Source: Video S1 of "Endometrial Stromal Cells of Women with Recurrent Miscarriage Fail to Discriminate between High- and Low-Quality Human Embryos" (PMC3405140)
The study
The authors grow human endometrial stromal cells (H-EnSCs) from biopsies of women with recurrent miscarriage and of fertile controls, decidualize them with 8-Br-cAMP and medroxyprogesterone acetate for 5 days, and scratch a cell-free strip (the migration zone) across the confluent monolayer with a pipette tip. They place a trophoblast spheroid, a human embryo or nothing in the strip and measure how the strip changes over 18 hours.

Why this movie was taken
It is an example of the spheroid assay, using decidualized H-EnSCs from a woman with recurrent miscarriage. The spheroid in the migration zone was made from 3000 cells of AC-1M88, a human extravillous trophoblast line. Single panel, greyscale transmitted light (the paper describes phase contrast for its still pictures); no fluorescent marker. The time-lapse covers 18 hours in 91 frames, so about 12 min per frame if evenly spaced. No clock or scale bar is visible in the frames supplied, and no scale is given.

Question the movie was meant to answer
How do the stromal cells at the strip edges and the trophoblast spheroid behave over 18 hours, and does stromal cell movement change during that time?

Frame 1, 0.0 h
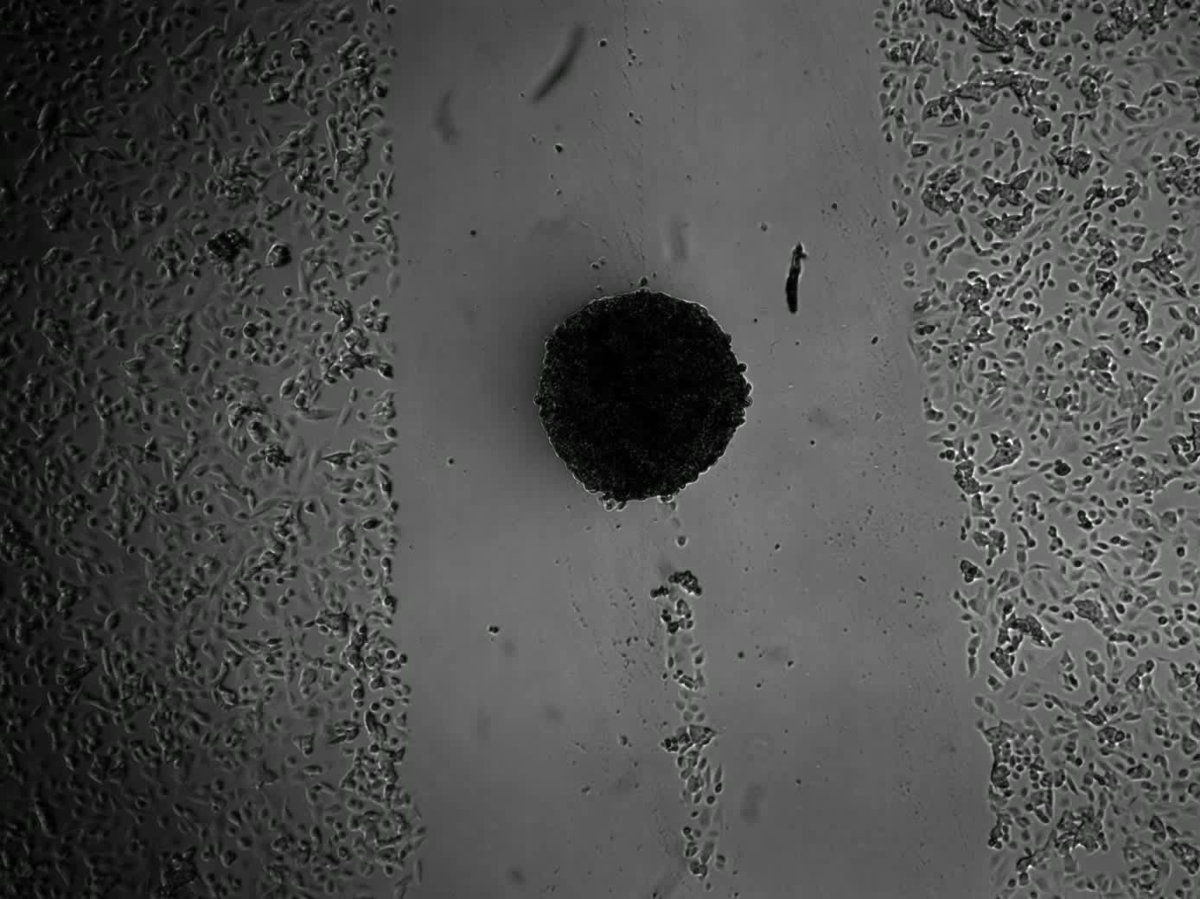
Endometrial stromal cells line the uterus beneath its epithelium. Under progesterone and cAMP signalling, mimicked here by MPA and 8-Br-cAMP, they decidualize, changing from fibroblast-like to secretory cells that regulate implantation. In other work, decidual cells also migrate around the embryo, helping to enclose it as trophoblast invades. The scratch gives them free edges, where loss of neighbours normally promotes Rac- and actin-driven protrusion into open space. The AC-1M88 spheroid stands in for the implanting embryo, as a possible source of soluble cues and, if the cells meet, direct contact. The assay asks whether stromal cells from a woman with recurrent miscarriage advance, and whether their movement changes over 18 hours.

At the start, neither population has visibly invaded the strip. The stromal margins are abrupt, with short, spindle-shaped to rounded cells and few extended protrusions, consistent with recent wounding. Many cells sit in clumps separated by gaps, so the sheet looks loosely connected, perhaps because cells have retracted. A trail of stromal cells survives below the spheroid, probably missed by the tip, and could seed closure from within. The trophoblasts remain a compact, rounded mass, too thick to transmit much light, with rounded cells at its rim but no spreading outgrowth, so attachment cannot yet be judged.

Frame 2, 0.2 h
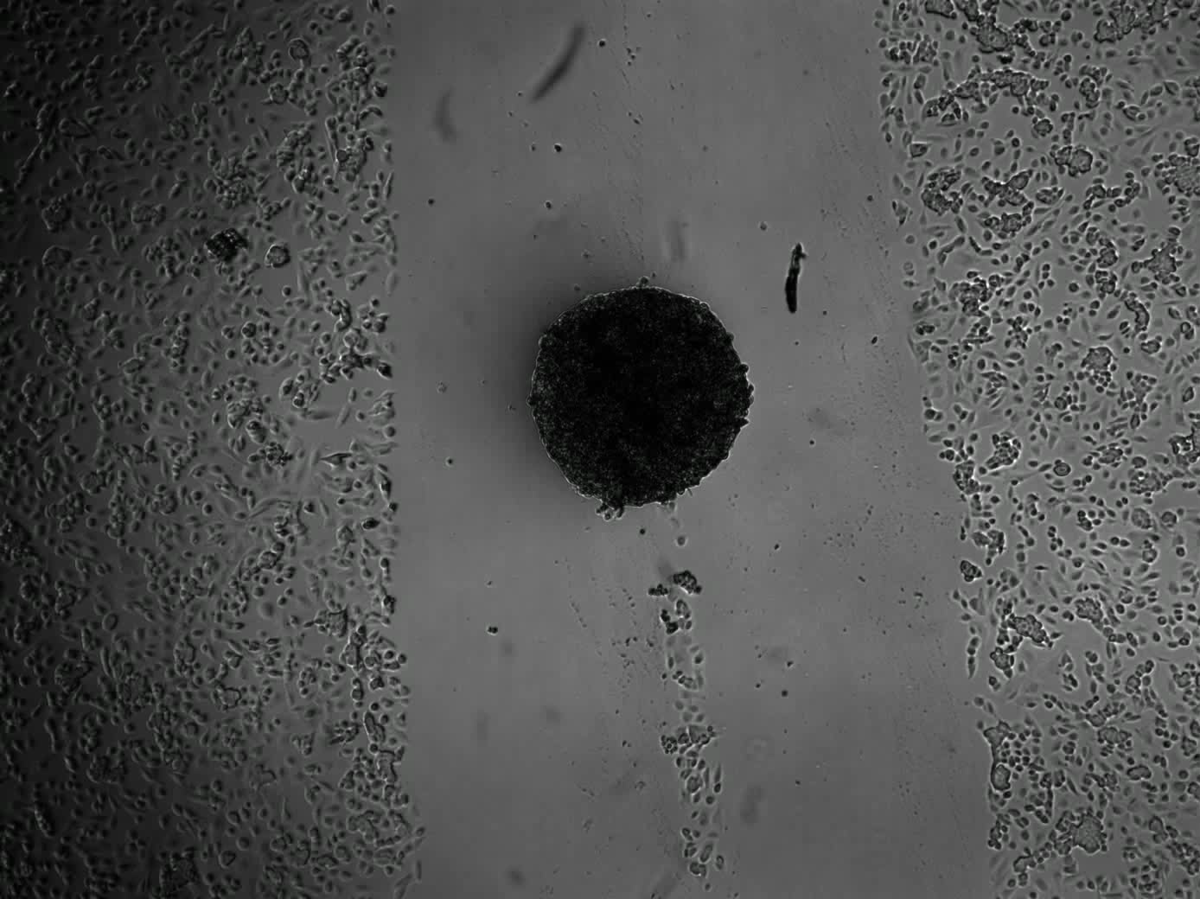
The trophoblast spheroid appears to be settling and relaxing slightly on the dish. Its outline is 4–5% wider on nearly all sides, and its interior passes a little more light, as expected if the ball flattens or its cells swell, although a small focus shift could add to both. This is too quick for growth by division. The rim cells may also be loosening and making early integrin contacts. A small knot of rounded cells stands out further from the lower rim, but no flattened cells crawl from it, so invasion has not begun.

The stromal cells have not advanced, and both margins hold their positions. Behind them, clumps lose their angular outlines and become paler and rounder without shrinking, and single cells start to show inside them, most clearly in the sheet to the right of the spheroid. That looks like cells rounding out or swelling rather than clumps contracting. Migration typically lags wounding while cells repolarize and rebuild adhesions, so 12 minutes without advance says nothing yet about their motility.

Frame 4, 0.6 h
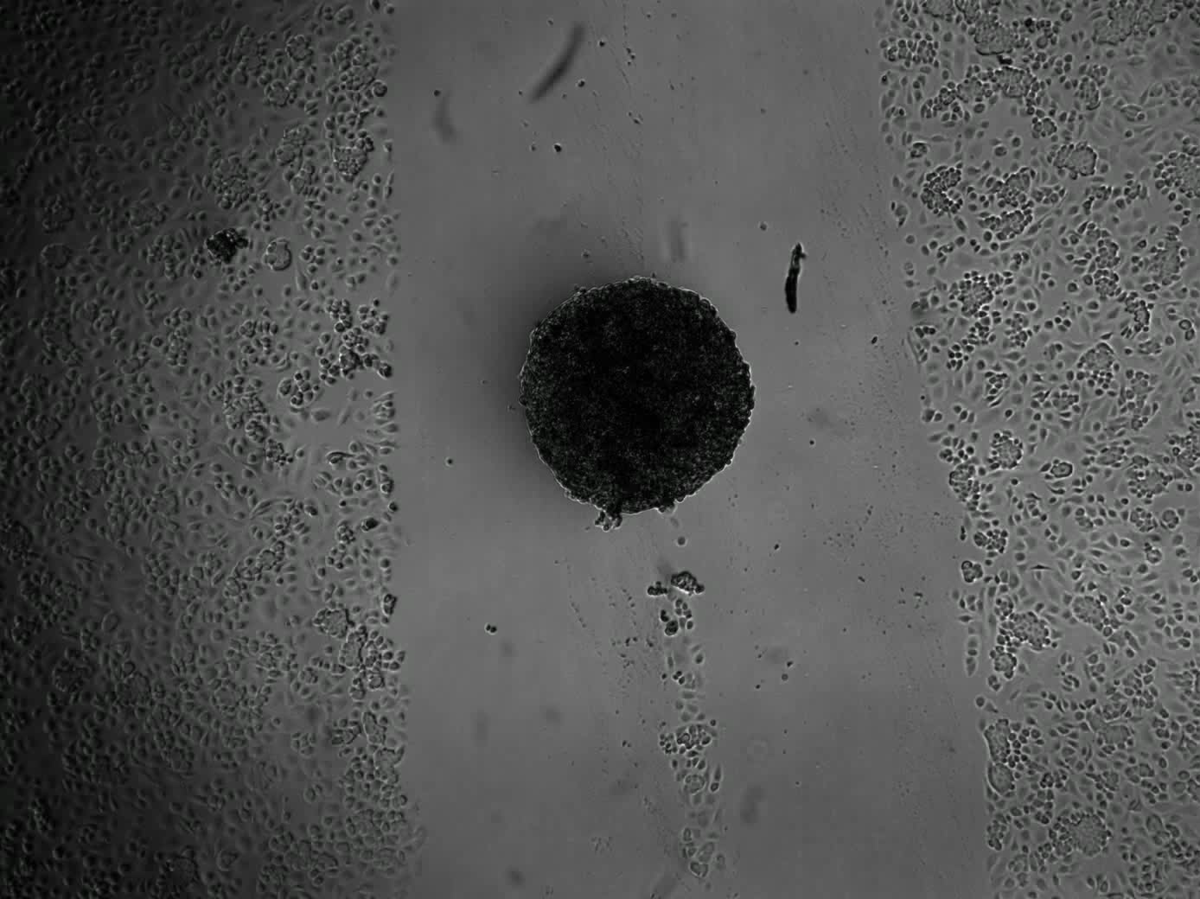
The trophoblast spheroid keeps expanding without sending out invading cells. Its diameter grows by roughly another 6% in 24 minutes, steadily and on most sides, and its interior passes a little more light. Division cannot act this fast, so the ball is probably relaxing and flattening as cell–cell tension eases, or its cells are swelling slightly. The knot at its lower rim moves out with the surface but stays rounded, with no visible lamellipodia.

The stromal cells are changing shape rather than migrating. Many near the left margin lose their spindle form and become rounder or broader, while in the right sheet the clumps keep roughly the same footprint but resolve into distinct round cells, with others beginning to show in the gaps. Cells may be remodelling actin and adhesions after wounding, but broadening in both populations could also reflect a shared response to warming or medium osmolarity; focus drift may add to it. Both margins remain in place, so directed closure has not begun.

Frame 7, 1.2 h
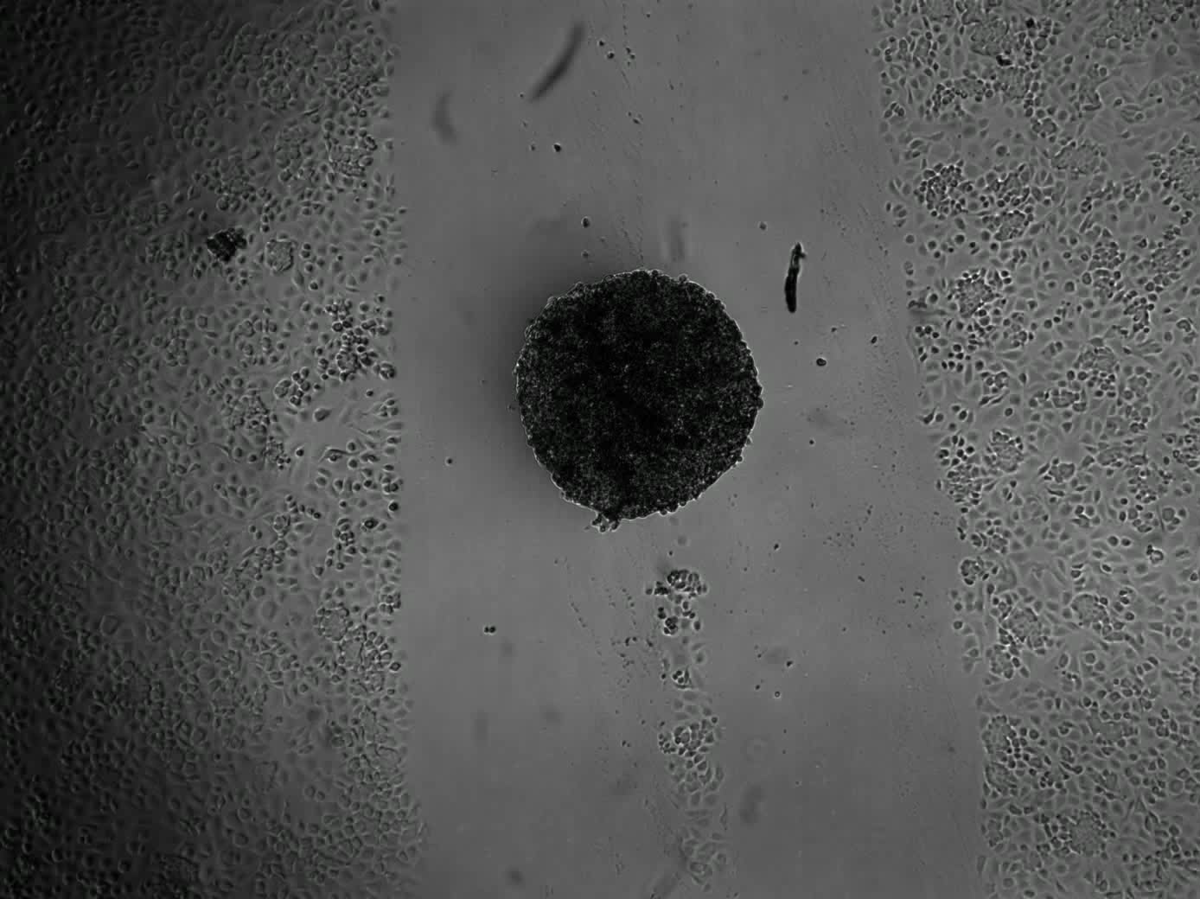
The stromal cells are respreading onto the dish, a likely first step before directed migration. Many clumps lose definition as their cells flatten, neighbours fill the spaces between them, and the surviving trail broadens in its lower part. This fits renewed integrin adhesion and actin-driven spreading better than simple swelling. A few cells at the left margin reach slightly into the strip, but neither front advances clearly as a sheet, so any closure is barely starting.

The trophoblast spheroid widens by another 5–6% over 36 minutes, more slowly than before, and transmits a little more light, consistent with continued relaxation and flattening. Its surface also sheds isolated cells. One rounded cell bulges from the top and then appears progressively farther away, and another seems to leave the side facing the right sheet. They cover several cell widths within 12 minutes without spreading, so they are probably drifting, perhaps weakly attached or dying, rather than invading. The lower knot remains rounded.

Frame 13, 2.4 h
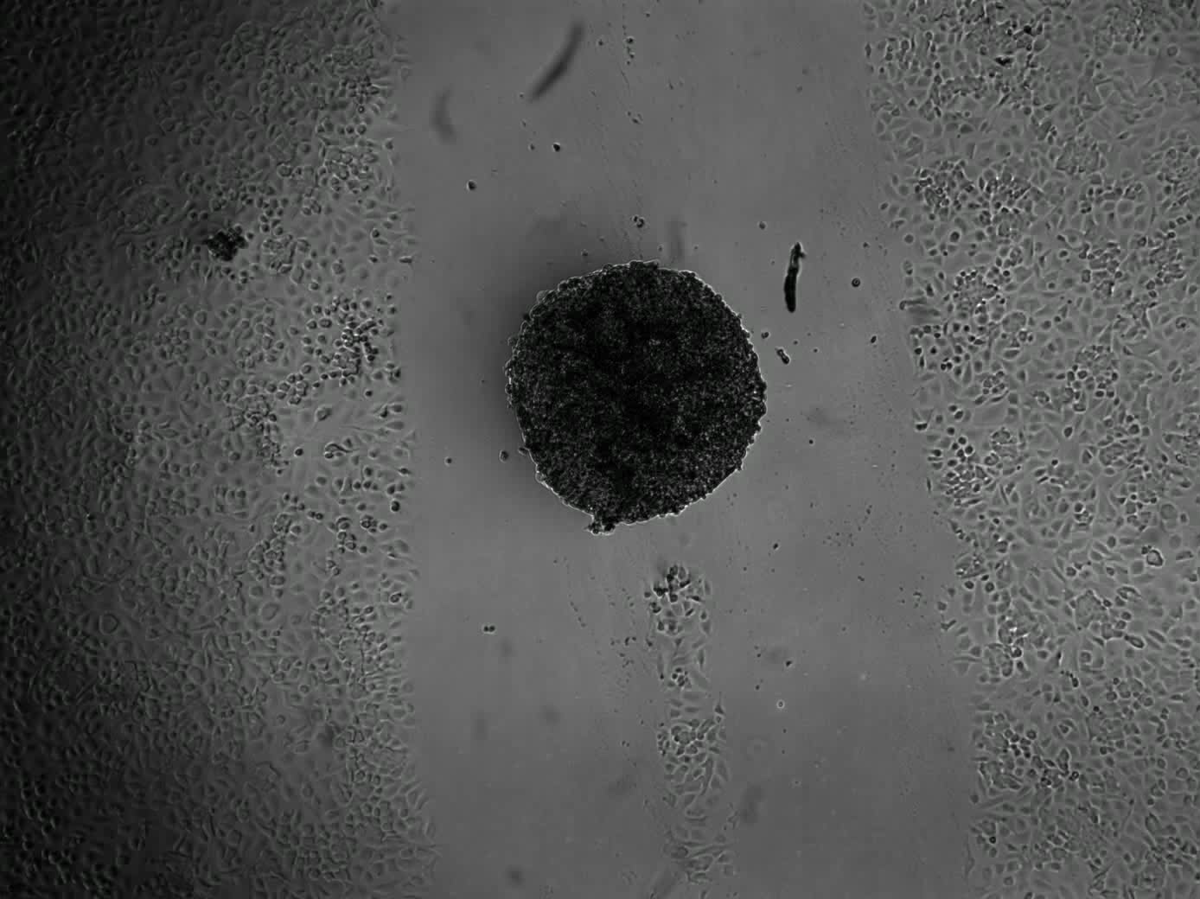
The stromal cells have moved from respreading to the first slow migration. Both sheet margins edge into the strip by roughly one cell width over 72 minutes, and the left border turns ragged as flattened, pointed cells reach past their neighbours. Clumps behind the fronts keep dissolving into spread cells, and in the surviving trail rounded cells give way to flat, angular ones. Rebuilt adhesions probably now let actin-driven protrusions pull the edge cells forward. Both margins, and parts far from the spheroid, respond, so release from neighbours could explain this without a trophoblast cue.

The spheroid widens by about another 6%, at about half the earlier rate, as if relaxation were nearing its limit, and no flattened outgrowth appears. It still loses cells: a small cluster leaves the top, another detaches toward the right sheet, and a rounded cell appears beside the lower left rim. The cell released earlier from the top travels steadily, over a cell width per 12 minutes, without spreading, which still favours passive drift over invasion.

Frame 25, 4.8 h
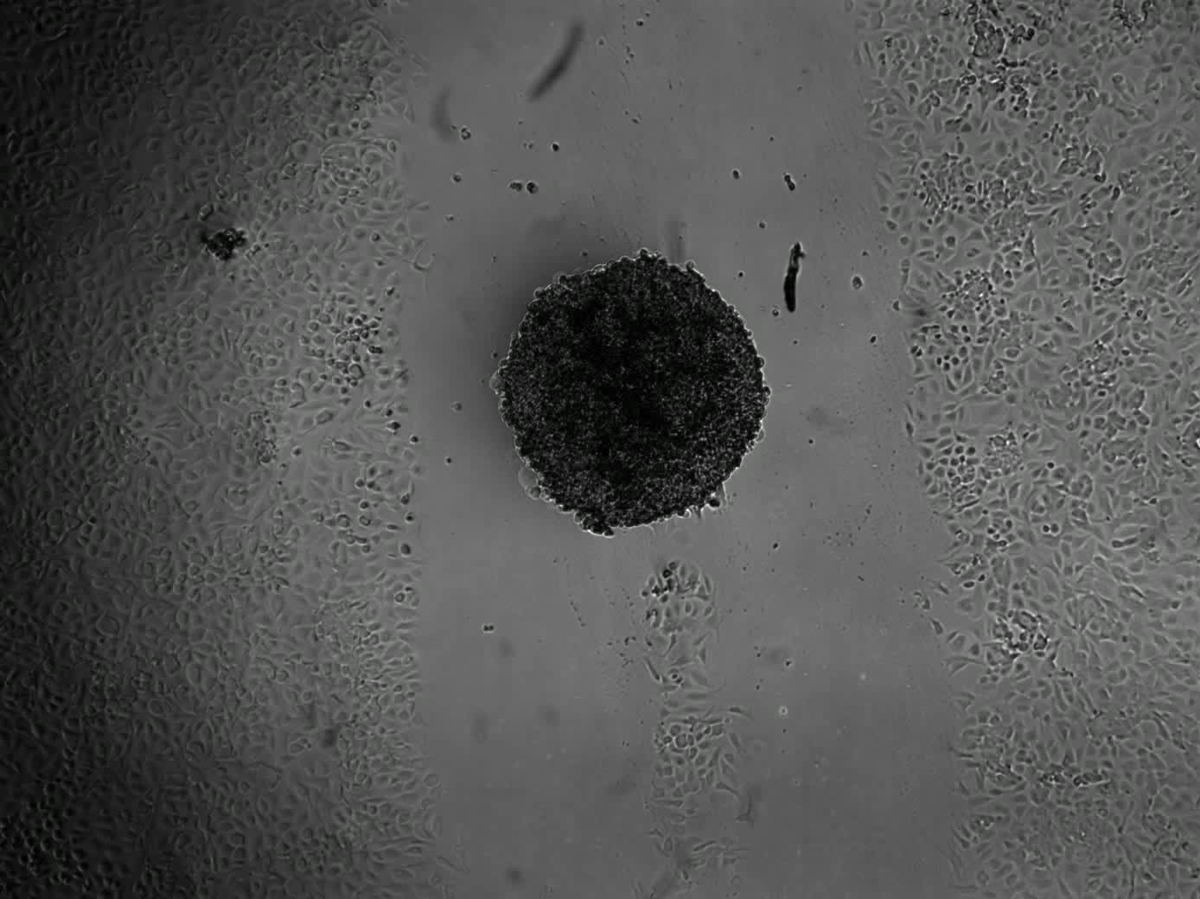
The stromal cells keep closing the strip slowly, led by individual edge cells rather than a tight sheet. Over 2.4 hours both margins gain only about one cell width, similar along most of their length, so the fronts show no sign yet of speeding up or of being drawn toward the spheroid. Left-margin cells flatten and point into the gap, and one ahead of its neighbours opens a broad, curved front, probably an Arp2/3-driven lamellipodium. Cells of the surviving trail spread sideways but have not reached the trophoblasts.

The spheroid widens by another 5%, again at a falling rate. Its rim turns knobbly as single cells bulge out, and clear blisters persist on its left side, probably large blebs or swollen, injured cells. Tiny projections at the lower right rim could be early attachments, but no flattened outgrowth follows. Shed cells still drift away; the first one and a later cluster have nearly stopped, probably caught on the dish, yet stay rounded, so this is not invasion.

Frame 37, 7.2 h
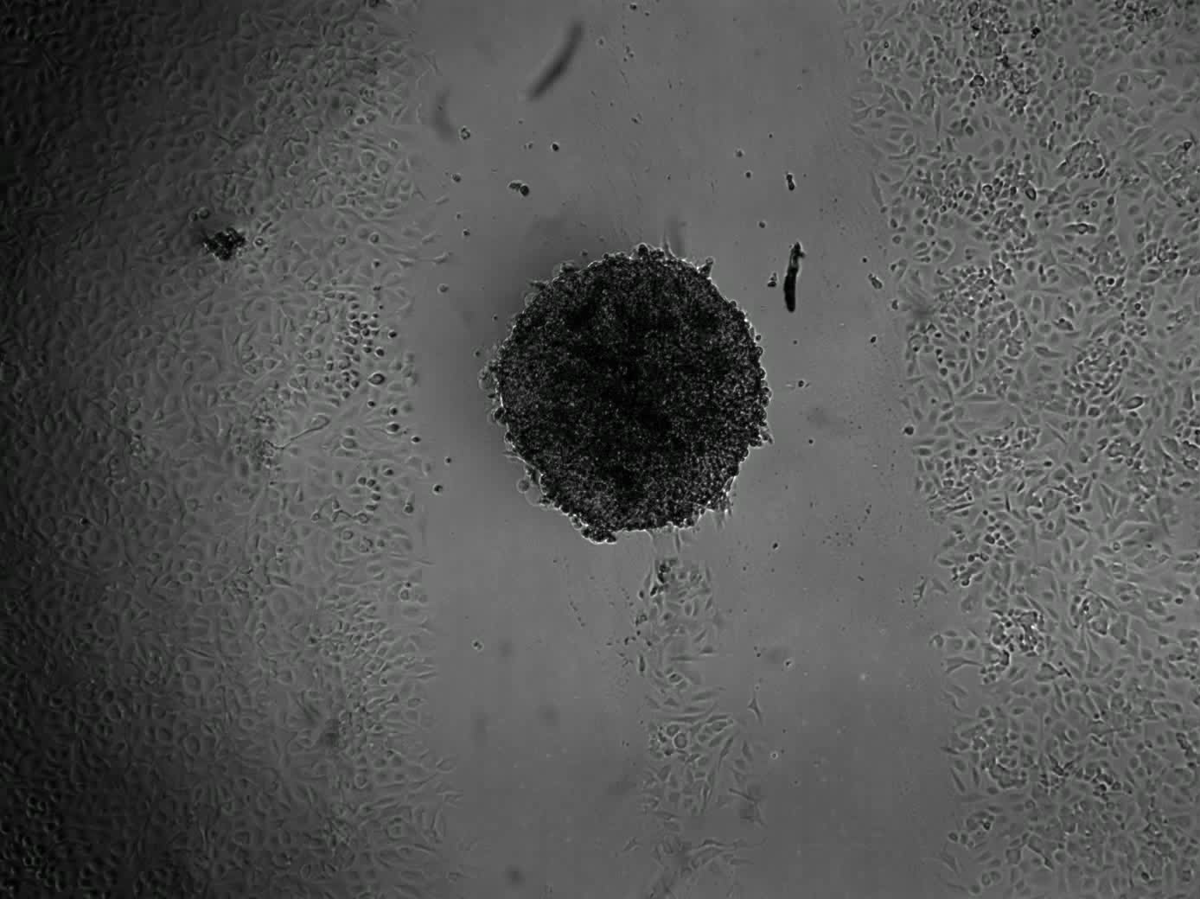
The trophoblast spheroid seems to be adding active attachment to passive flattening. It widens by only about 2–4% over these 2.4 hours, its slowest expansion so far, while pointed projections lengthen and multiply at its rim. They are clearest at the lower right; by about 6 h others stand at the upper right and, as thin strands, along the edge facing the surviving stromal trail. This strengthens the earlier hint of attachment: rim cells are probably extending actin-rich protrusions and gripping the dish through integrins. No flattened cells have crawled out, so invasion is still not visible. The clear blisters on the left side persist.

The stromal cells still advance slowly, each margin by about a cell width or less, with single pointed cells leading. The trail's top cells keep flattening, and one spindle-shaped cell stands apart in the open strip. Only a narrow gap separates trail and spheroid, and by 7.2 h the strands from the rim cross most of it, but contact is not clear. The sheet fronts show no acceleration or bias toward the trophoblasts, and rounded clumps persist in the right sheet.

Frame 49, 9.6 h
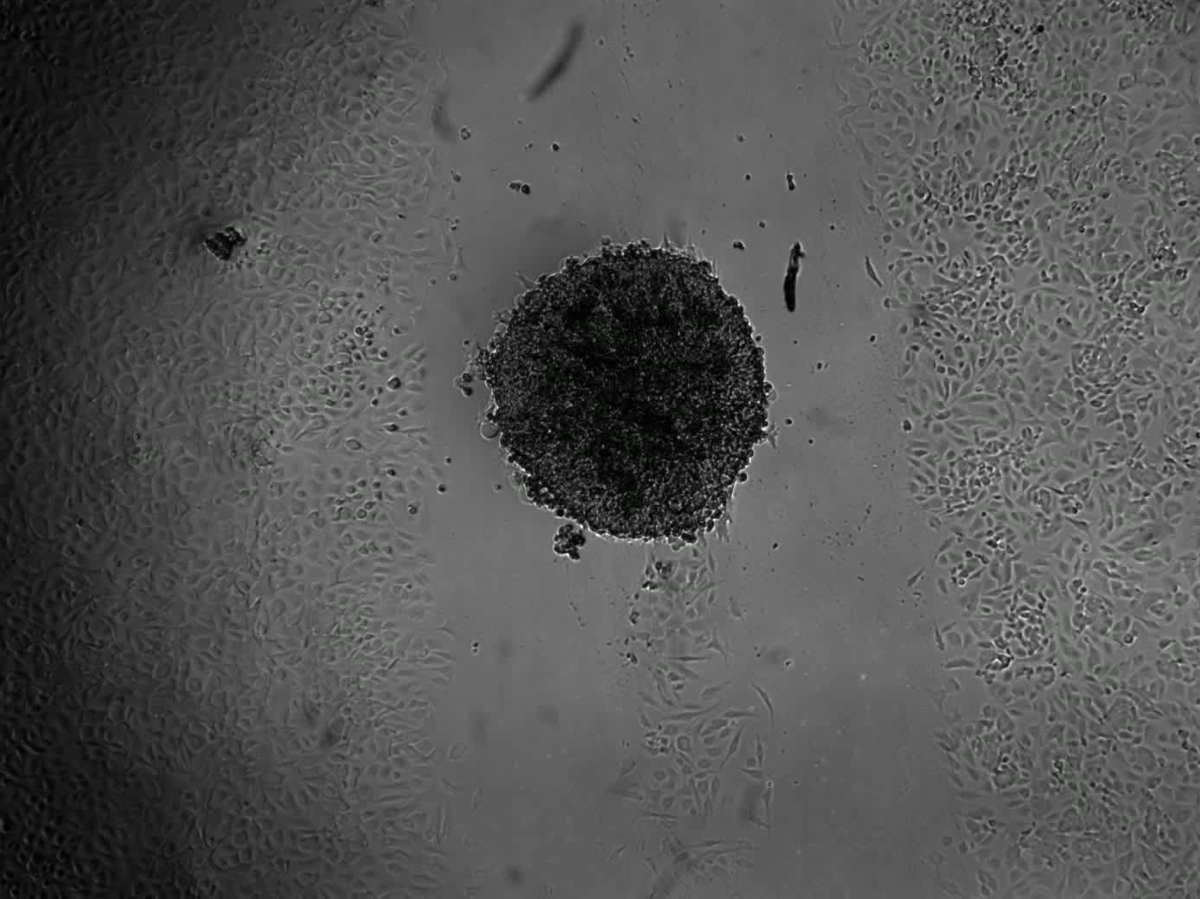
The trophoblast spheroid is loosening at parts of its rim while spreading and gripping at others. The rounded knot at its lower left edge bulges out by 8.0 h, narrows to a neck and, by 9.6 h, hangs beside the rim as a cluster that is almost separate; a smaller group buds from the left side. These exits take over an hour, unlike the earlier rapid drift, so weakening cell–cell adhesion, probably with some dying cells, fits better than crawling. Meanwhile the spheroid widens by another 4–5%, slightly faster than before and most on its left side. One upper right projection shrinks, but several new spikes stand along the top and upper right by 9.6 h, and one persists at upper left. This suggests that individual grips are dynamic while attachment as a whole increases, still without broad flat outgrowth.

The surviving trail's stromal cells lengthen into spindles and fan sideways. Its uppermost cells and the strands from the spheroid close the gap between them, and by 9.6 h elongated cells lie between trail and lower right rim, so the first stromal–trophoblast contact is likely, although overlap in depth could mimic it. Both main sheet fronts advance at the same slow pace as before, with isolated cells ahead of them, so any contact cue has no visible effect on the sheets.

